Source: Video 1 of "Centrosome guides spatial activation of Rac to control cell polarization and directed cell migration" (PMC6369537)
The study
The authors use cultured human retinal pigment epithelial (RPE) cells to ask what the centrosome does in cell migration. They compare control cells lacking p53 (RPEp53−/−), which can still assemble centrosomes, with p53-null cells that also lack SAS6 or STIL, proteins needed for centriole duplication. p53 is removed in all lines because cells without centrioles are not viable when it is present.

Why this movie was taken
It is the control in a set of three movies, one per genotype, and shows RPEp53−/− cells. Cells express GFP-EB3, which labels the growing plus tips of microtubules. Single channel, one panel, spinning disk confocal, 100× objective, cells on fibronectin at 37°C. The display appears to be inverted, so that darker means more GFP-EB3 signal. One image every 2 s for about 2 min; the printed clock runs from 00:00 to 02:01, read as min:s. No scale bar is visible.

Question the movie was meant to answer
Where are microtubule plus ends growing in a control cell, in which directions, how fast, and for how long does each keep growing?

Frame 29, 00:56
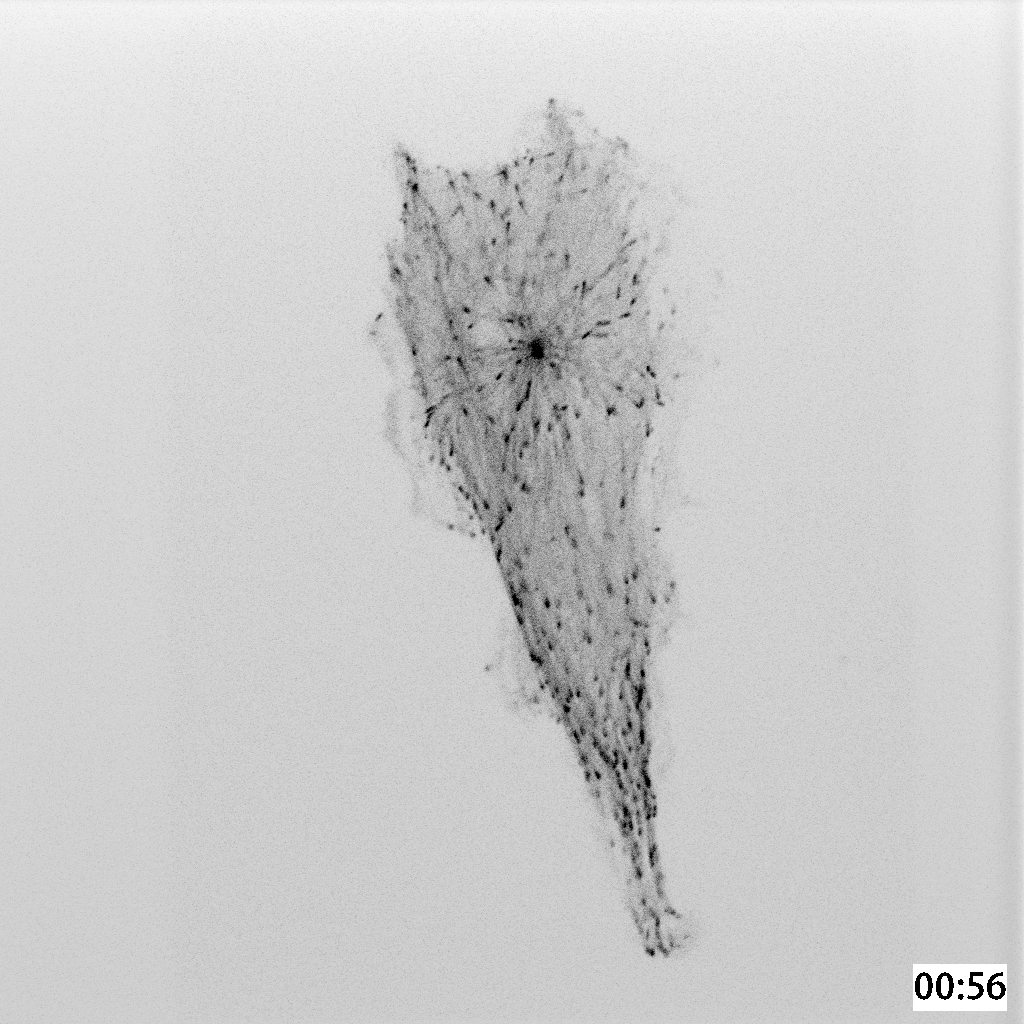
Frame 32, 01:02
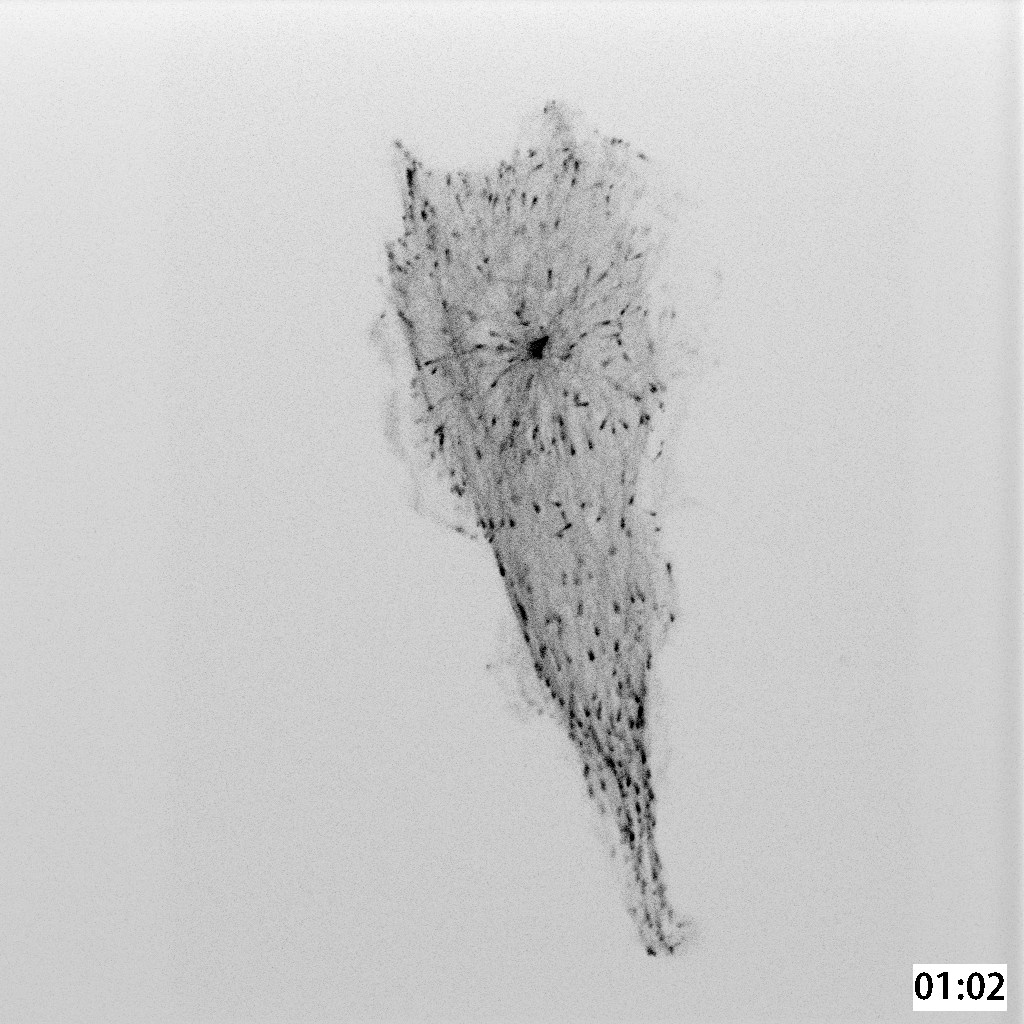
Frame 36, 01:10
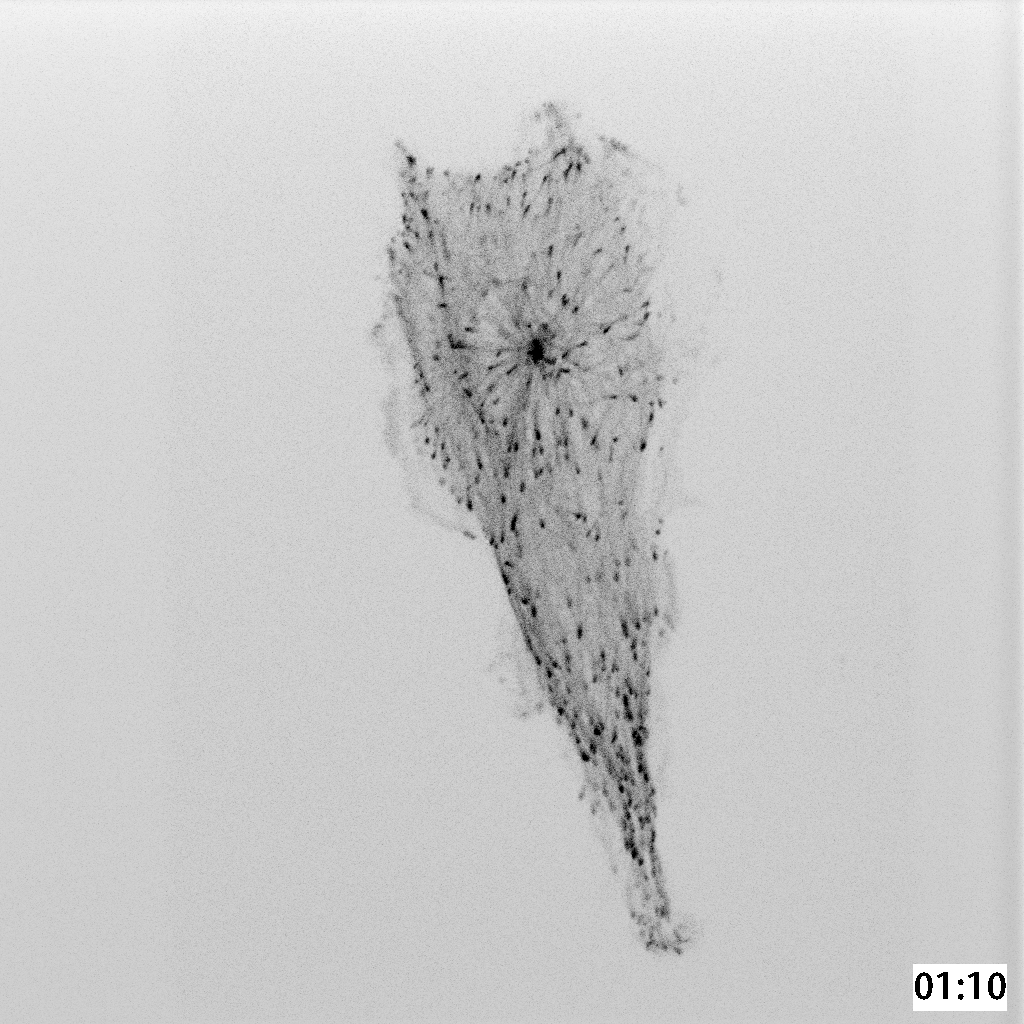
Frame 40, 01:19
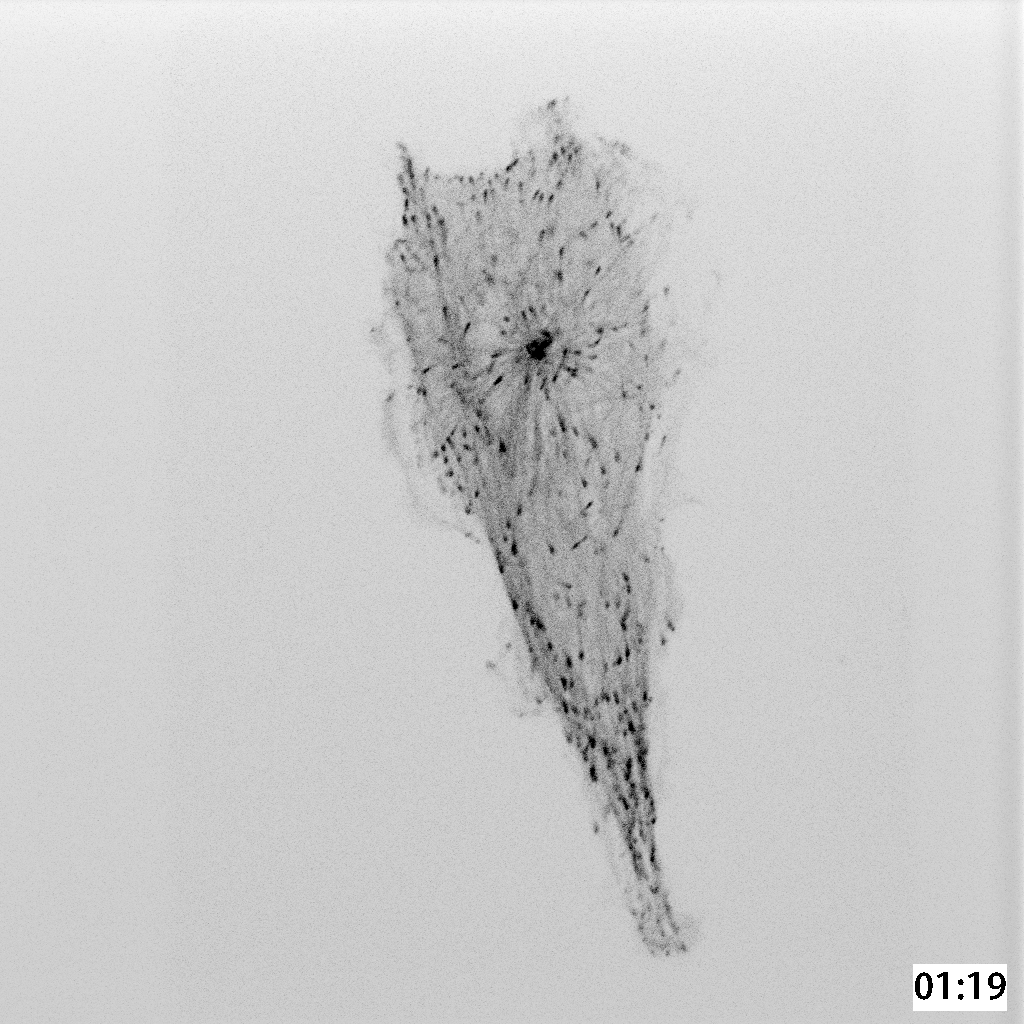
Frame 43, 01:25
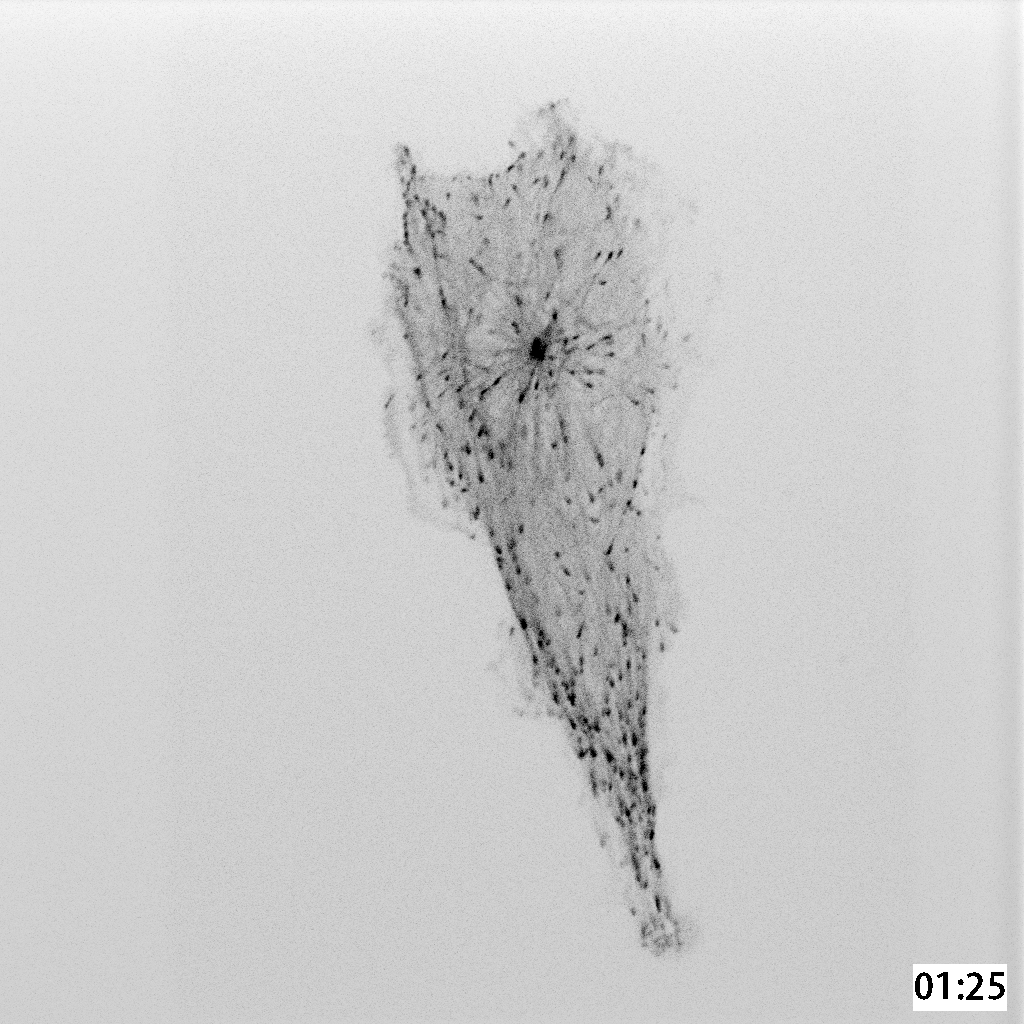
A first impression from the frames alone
Long tangential microtubule bundles that bypass the centrosome become conspicuous in the second minute. Seen: in the first half minute this flank shows mostly radial or diffuse fibres. From about 00:54, and clearly from 01:00 to 02:01, one to two long, nearly straight fibres carrying weak GFP-EB3 signal and comets run from the horn obliquely toward the taper. They pass beside the focus rather than through it. The notes describe an essentially radial array and do not explain these fibres. Established: EB proteins bind weakly along the lattice, so bundles can show as faint lines; non-centrosomal arrays exist in many cells. Inference: the cell may be assembling or zippering a second, non-radial bundle system along the horn-to-tail axis, even though a working centrosome is present. Alternatives are a slow focal change revealing existing fibres, or centrosomal microtubules that bent and became aligned along tension lines. If control cells build such bundles, centriole-less cells might be using a system that is already there.

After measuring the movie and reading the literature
Side bundle beside the centrosome straightens, origin unresolved
In one control cell, a microtubule bundle running beside the centrosome becomes straighter and more continuous in the second minute, but parts of it were there from the start, its growing tips point outward like the rest of the cell, and where they start could not be established.

The first reader saw long straight fibres passing beside the centrosome in the second minute, and suggested that the cell was assembling a second, non-radial bundle system. In this one cell the fibres are real. A line runs from the horn, about 80 pixels left of the centrosome, into the taper. On a fixed path, upper-half contrast rose from about 9 to 28, the comet-suppressed signal rose too, and parallel paths did not change. No global focus step, background change or repeated frame explains it, although a local height change cannot be excluded.

Assembly of something new is not shown. Pieces are visible from the first frames, the lower half is constant, and an outer edge-parallel line is present throughout. When the path is free to follow the brightest route, mean strength is flat; only straightness and the weakest stretches improve. Lines elsewhere fade by as much, and the share of strong continuous lines does not change.

Growing tips on the line run outward: 28 of 29 toward the horn above, 14 of 16 toward the tail below. That argues against one bundle with a single polarity from horn to tail. It does not mark the bundle as special, because paths off the bundle and on the opposite flank diverge in the same way, and the whole cell is 95% outward. A patch of mixed polarity lies where the bundle passes the centrosome, 28 of 72 neighbour pairs. The absence of tracks crossing that level means nothing, since no other path had any.

The origin is unresolved. Spokes meet the bundle, and one event at frames 34-37 looks like a comet turning onto it. Yet a backward search reached the centrosome from only 1 of 13 bundle comets, against 14 of 26 ordinary radial comets, and failed for that event. Non-centrosomal starts, rescue along older microtubules and missed links all remain open. Cause and guide are untested, since only EB3 is labelled.

There is no second control movie. The two mutant movies have long bundles from the start and more antiparallel neighbours, 0.110 and 0.126 against 0.027, one cell each.

The source paper pools speeds and lifetimes and does not describe this bundle; Figure 2A shows tail bundles in a control cell. Edge-parallel turning, mixed populations and template-guided regrowth are already in print. What remains is a modest single-cell example.

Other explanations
1. Genuine assembly of a second, non-centrosomal bundle (Golgi- or CAMSAP2-anchored), about 20%. For: 12 of 13 bundle comets not traced to the centrosome; mixed polarity at centrosome height (28 of 72 pairs); contrast rise. Against: segments present early, no net gain on a free path. No minus-end or Golgi label.
2. Local focal or height change, about 10%. For: single plane, 4-8 px drift. Against: sharpness, lower half and outer line unchanged. A local change of height cannot be excluded.
3. One continuous bundle with a single polarity from horn to tail, under 5%. Against: tracks diverge in the two halves. The lack of crossing tracks is not evidence.
4. Bent centrosomal microtubules joining the flank. This concerns origin and can hold with the best explanation. About 35% as main source. For: spokes meet the bundle, outward polarity. Against: 1 of 13 traced versus 14 of 26 in the positive control; some spoke comets cross straight over (frames 29-32).
5. Comet clustering on one line instead of more lattice: the 25th-percentile rise speaks against, flat track number is neutral. EB3 cannot settle lattice content.

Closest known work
Nearest: PMC11697242 (opened in passages). Fibroblast microtubules are radial inside and run parallel to the edge in the rim, with a low-alignment band between; it also cites stress fibres guiding microtubules to corners and vimentin as tracks for regrowth in migrating RPE1 cells. Same: radial to edge-parallel change and a transition zone. Differs: fixed, averaged, circular cells, no comets.
PMC5898915 (opened in passages): in control endothelial cells with a centrosomal EB3 array a significant population is non-centrosomal. Same: coexistence. Differs: no timing of a bundle in the passages read.
PMC9389290 (review, passages): Gan et al. 2016, vimentin templates microtubule regrowth along the polarity axis; original not opened.
PMC4639703 and PMC8834581 (reviews, passages): Golgi-derived microtubules coexist with the radial array.
Left as new: only the timed straightening of one flank bundle in one live control cell, and a polarity-mixed patch where it passes the centrosome.

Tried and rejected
My first reading, that diverging polarity marks the bundle as two special half-bundles, was dropped: off-bundle and mirror paths diverge too. The claim that no comet runs the whole bypass was dropped as evidence: no path gives crossings and runs are too short. The near 85-degree turn was downgraded: the backward search failed for that comet and traced only 1 of 13. Automatic turn census (1, 1, 2 events) missed the candidate turn, so uninformative. Random-copy test (0 of 600) biased by path choice. Control paths crashed in a check and were rerun in a check. A guessed PMC id returned an unrelated physics paper.

